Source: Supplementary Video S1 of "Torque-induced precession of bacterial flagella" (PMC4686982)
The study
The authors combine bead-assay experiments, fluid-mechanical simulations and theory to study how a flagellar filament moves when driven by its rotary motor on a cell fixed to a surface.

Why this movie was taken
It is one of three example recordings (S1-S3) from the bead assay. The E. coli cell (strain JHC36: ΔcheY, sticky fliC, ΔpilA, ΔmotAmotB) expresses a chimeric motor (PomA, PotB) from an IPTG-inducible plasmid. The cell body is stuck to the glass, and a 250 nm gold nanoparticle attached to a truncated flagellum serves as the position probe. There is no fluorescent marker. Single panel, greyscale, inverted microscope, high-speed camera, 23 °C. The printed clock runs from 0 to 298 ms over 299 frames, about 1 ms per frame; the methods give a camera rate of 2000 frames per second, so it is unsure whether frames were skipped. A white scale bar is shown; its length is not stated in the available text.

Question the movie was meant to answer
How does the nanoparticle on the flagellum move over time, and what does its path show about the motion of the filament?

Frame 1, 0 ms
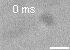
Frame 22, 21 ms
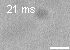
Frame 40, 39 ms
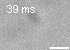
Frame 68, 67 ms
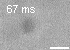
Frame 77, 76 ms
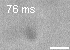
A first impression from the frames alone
The particle's outline acts as a roll gauge, and its beat favours half a spin per 7 frames. Seen: the particle image is elongated rather than round. Its long axis turns progressively counterclockwise by roughly 25-45 degrees per frame by eye: near-upright to oblique at 102-103 ms and 271-272 ms, and further over at 144-145 ms. The notes find that shapes repeat about every 7 frames and match poorly at 3-4 frames, while the centre hardly shows the beat. Inference: a long axis that keeps turning one way looks the same after half a turn, so 180 degrees per 7 frames means about 14 frames per spin. One spin per 7 frames would need the outline to rock or change length once per turn instead. This could settle the choice the summary left open, and it means a nominal 250 nm sphere may be a pair or a lopsided particle that reports filament roll directly.

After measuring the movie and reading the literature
Marker's outline shows a faster flagellum spin
In one recording of one cell, the gold marker on a bacterial flagellum looks elongated, and its outline is best explained by one full turn, not half a turn, about every seven frames, or near 280 turns per second rather than the roughly 170 stated for that movie.

What could not be tested comes first. There is one cell with an elongated marker (1 of 3 movies), no electron microscopy and no immobile particle. No single simulated geometry matched every measured number. That the marker is a particle pair is inference.

The marker is not round. Ellipse fits in all 299 frames give a median aspect ratio of 1.33, and the long axis turns counterclockwise in 88% of steps. Folding on spin phase shows a dumbbell sweeping round. So the first reader's observation holds: the outline turns one way, repeats about every seven frames, and the centre hardly beats.

The half-turn arithmetic does not hold. Shape lines appear at 0.149 and, more strongly, 0.28-0.29 cycles per frame, with 0.4% of power at 0.06-0.10. A tilted, obliquely attached body making one full turn per seven frames gives this pair. All seven constant-spin simulations of it did so, whereas both half-turn simulations left the upper line almost empty (0.02 against 0.205). The two lines also keep the phase relation to revolution that geometry requires (0.895, scrambled 99.9% level 0.67). Folding over 14 frames gains nothing.

Evidence against: naive counting of axis turns gives 23.9, near the half-turn value of 22.0. Full-turn simulations range from 23.0 to 40.5 with tilt, so the count cannot decide. But those matching the line ratio gave about 38 turns, and those matching the turns gave too large a ratio; the real phase lock is also looser than simulated (0.90 vs 0.97-0.99). The two-blob model is incomplete.

Fig. S1 matches the movie only at 0.5 ms per frame, so the printed clock is about twofold slow. Spin is then about 280 Hz (about 270 relative to the revolving filament), and revolution 13.6-13.9 Hz. The Fig. S1 legend says ~170 Hz and a 17 nm circle. A steady injected 17 nm circle is recovered, but the movie's centroid shows none; weak peaks near 170 Hz are no stronger than their neighbours. The same centroid method gives ratios near the published values for S2 and S3 (14.4 and 4.6). Four of 42 Table S1 rows resemble S1 in radius and revolution, with spins of 250-400 Hz; suggestive, not an identification.

Anisotropic markers as angle gauges are known: nanorods on the flagellar hook are nearest, with bead duplexes on F1-ATPase and nanorods on kinesin. What is left as new is small: an accidental gauge in one recording that disagrees with one captioned spin value. It does not challenge the paper's mechanism of precession.

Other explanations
(1) Half a spin per 7 frames (first reader), about 0.08. For: net turns 23.9 vs 22.0. Against: the dominant 0.28-0.29 line would be a 4th harmonic, absent in both half-turn simulations; an oblique half-speed body also puts 21% of power in 0.06-0.10, where the data have 0.4%. Folding at 14 frames does not improve the cross-validated fit (7 bins 0.030 vs 0.079; 14 bins 0.046 vs 0.065).
(2) The caption's 170 Hz, about 0.03. Simulated lines at 0.170 and 0.092 are not in the data; folding at 170 Hz gives negative fit. For: weak centroid peaks of 0.14-0.22 px lie in 0.075-0.095, but of the opposite sense and no stronger than neighbouring bands.
(3) Motion blur from orbiting, under 0.03. Excess width is about 3.4 px; the centroid has no coherent orbit of that size.
(4) Fixed optical aberration, under 0.01; it would not turn with spin. No immobile particle was available to test directly.
(5) Frame interval. Fig. S1 turning points match this movie only at 0.5 ms/frame, so the printed clock is about twofold slow. Spin/revolution is unaffected: about 20, against 170/13 = 13.

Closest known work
Nearest: PMC13408457 (passages opened): gold nanorods on the E. coli hook read flagellar rotation by polarization. Same: anisotropic marker as flagellar angle gauge. Differs: deliberate rods, passive motors, no precession.
PMC4686982 (source; passages, Methods and supplement opened): same cell, spin from centroid only; caption speed differs.
PMC4052266 (passages opened): bead duplexes show F1-ATPase rotation, with pair drag. Different motor, deliberate pairs.
PMC9767927 (passages opened): nanorods on kinesin turning 180 deg per orbit. Different motor; relevant to the half-turn question.
PMC5638882 (abstract only): nanorod azimuth and elevation tracking.
Left as new: only that an apparently accidental elongated probe reads roll in this one precession recording and disagrees with its captioned spin.

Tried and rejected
First ellipse fits to S2/S3 had the wrong contrast sign and were discarded, then redone. Net-turn counting was rejected as a spin counter because full-turn simulations span 23.0-40.5. Centroid spin was tried with Gaussian and thresholded weights and per revolution: no clear line. Spin varies about 0.127-0.148 round the orbit, but differently in the two revolutions, so no position effect is claimed. A 14-frame end-to-end asymmetry was not found; 92 of 299 frames were excluded from folding. My first simulations took spin phase from the data, which was circular for frequency; repeated with constant spin. Identifying S1 as Table S1 case 4 was weakened: four rows match within 10%.

